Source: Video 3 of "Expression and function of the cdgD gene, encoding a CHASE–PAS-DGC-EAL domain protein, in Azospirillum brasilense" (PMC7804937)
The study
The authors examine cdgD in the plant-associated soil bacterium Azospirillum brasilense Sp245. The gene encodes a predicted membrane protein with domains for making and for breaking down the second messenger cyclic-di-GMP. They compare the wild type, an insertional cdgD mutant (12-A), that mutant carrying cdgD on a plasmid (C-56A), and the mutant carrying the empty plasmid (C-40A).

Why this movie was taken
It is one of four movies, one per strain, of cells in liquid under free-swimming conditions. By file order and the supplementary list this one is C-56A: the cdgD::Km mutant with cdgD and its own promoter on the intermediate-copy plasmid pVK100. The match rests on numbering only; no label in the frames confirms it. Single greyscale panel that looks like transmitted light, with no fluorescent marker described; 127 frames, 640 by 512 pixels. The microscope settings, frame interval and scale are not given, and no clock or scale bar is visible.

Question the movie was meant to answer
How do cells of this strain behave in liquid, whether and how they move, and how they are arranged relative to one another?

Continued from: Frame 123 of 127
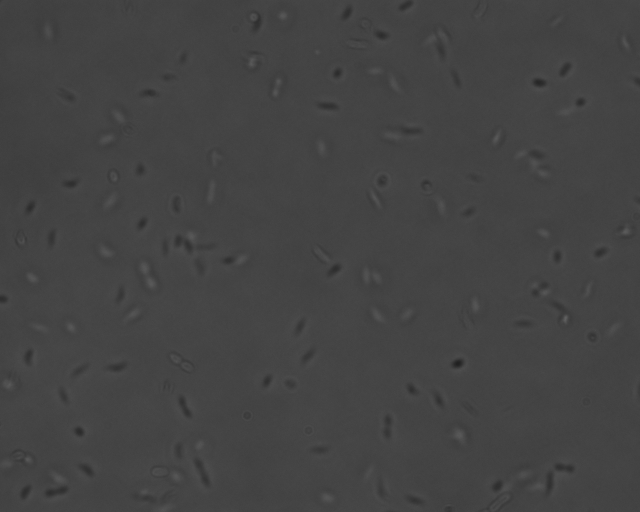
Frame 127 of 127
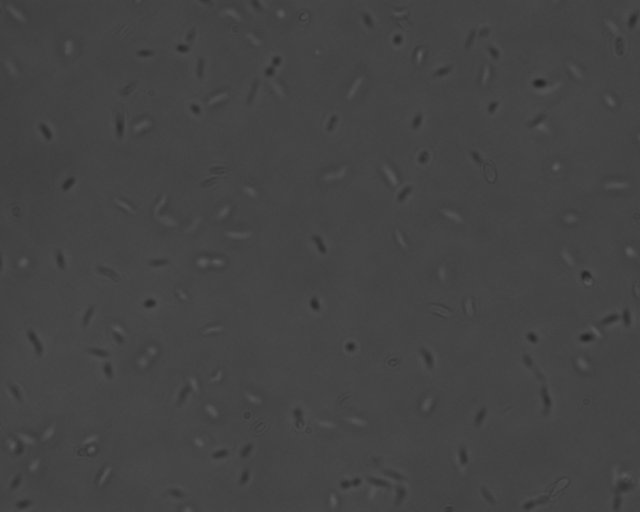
Swimming scatters the five-cell cluster within a step, while two passive bodies again reveal the flow. The out-of-focus pair turns and travels about two pair lengths, its lobes still meeting pole to pole though other cells crowd it early on. A small cell lower down covers nearly the same distance the same way, so the liquid probably carries both. The sharply focused, constricted pair cannot be followed.

Two cells stay put despite that flow, in different ways. The short, dark cell in the upper field keeps its place and very nearly its orientation at every step, so it is probably held rigidly to the glass. The oval cell in the lower field is still at the spot it took at about frame 32, and still turns from frame to frame, as if tethered at one point.

The movie ends with new untested chains and groups, but no large floc. The strain therefore behaves as a mostly motile, dispersed population with joined pairs, probably late divisions, and rare attachment. If this is C-56A, restored *cdgD* is compatible with swimming; only comparison with the other strains can show whether CdgD changed motility or clumping, and cyclic-di-GMP was not measured here.

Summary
*Azospirillum brasilense* swims in liquid with a polar flagellum; in many bacteria, low cyclic-di-GMP favours swimming and high levels favour attachment. CdgD carries domains for making and degrading this messenger, and later work describes it as acting on motility and biofilm through its synthesizing activity (PMC9683572). The movie shows only behaviour. No clock is given, so times are frame numbers.

At frame 1 the population is mostly single rods with some end-to-end pairs. From frame 2 to 127, most rods rearrange so much at each step that they cannot be matched, while a few bodies drift slowly together and a handful of cells stay held in place. Flagellar swimming is therefore the best explanation for the mixing. Joined pairs drift and turn without separating: a necked pair in frames 2–48, another in frames 46–87, a small waisted pair in frames 89–116 and an out-of-focus pair in frames 109–127. Around frames 39–43 a surge in the flow carries several pairs together while held cells do not move. Chains and clusters repeatedly disappear, often within one or two frames. Some held cells turn at one spot (frames 1–48, 32–127), others keep their heading (frames 49–69, 117–127). No large floc forms.

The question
The movie answers this partly. Most cells appear to swim: in one step only about 3% of dark cells have any cell within a quarter of a cell length of their old place, against 1% by chance, while passive pairs move slowly together. Their arrangement is mostly dispersed, with persistent pole-to-pole pairs and brief groups; crowds break up in frames 110–113. Speed, turning rate and the motile fraction cannot be measured without a frame interval, scale and individual tracks. Strain identity rests on file numbering. If this is C-56A, restored *cdgD* is compatible with swimming and dispersal. In the three companion movies, numbered as wild type, 12-A and C-40A, the same measure gives about 48%, 59% and 79%, and many more cells stay in place. That includes the file numbered as wild type, so this movie does not simply restore wild-type behaviour. Focal depth, attachment and frame interval may differ between the movies, so CdgD's effect cannot be read from them alone.

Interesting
First, joined pairs survive drift, turning, crowding and a flow surge (frames 2–48, 46–87). Slow daughter-cell separation is likely; strong polar adhesion is possible. I am confident that they persist, but less so of the cause. Membrane and cell-wall dyes with longer tracking would show whether a septum joins them, and strain comparison whether CdgD matters.

Second, one waisted pair follows a curved path that ends nearly against the flow (frames 111–123), while a neighbouring pair drifts the other way, so a flagellum may work before daughters separate. I am confident of the path and moderately so of the cause. Faster imaging with labelled flagella would show whether one or both daughters drive it.

Third, cells hold to one spot in two ways: some turn to a new heading at almost every frame, one for more than 90 frames, and others stay fixed. The first fits a single-point tether, perhaps by the flagellum or a pole, and the second a firmer hold. I am confident that they stay put, but not of the tether or of whether a motor turns them. Faster imaging with labelled flagella and a flow-detachment assay, with a cyclic-di-GMP reporter, would test this.

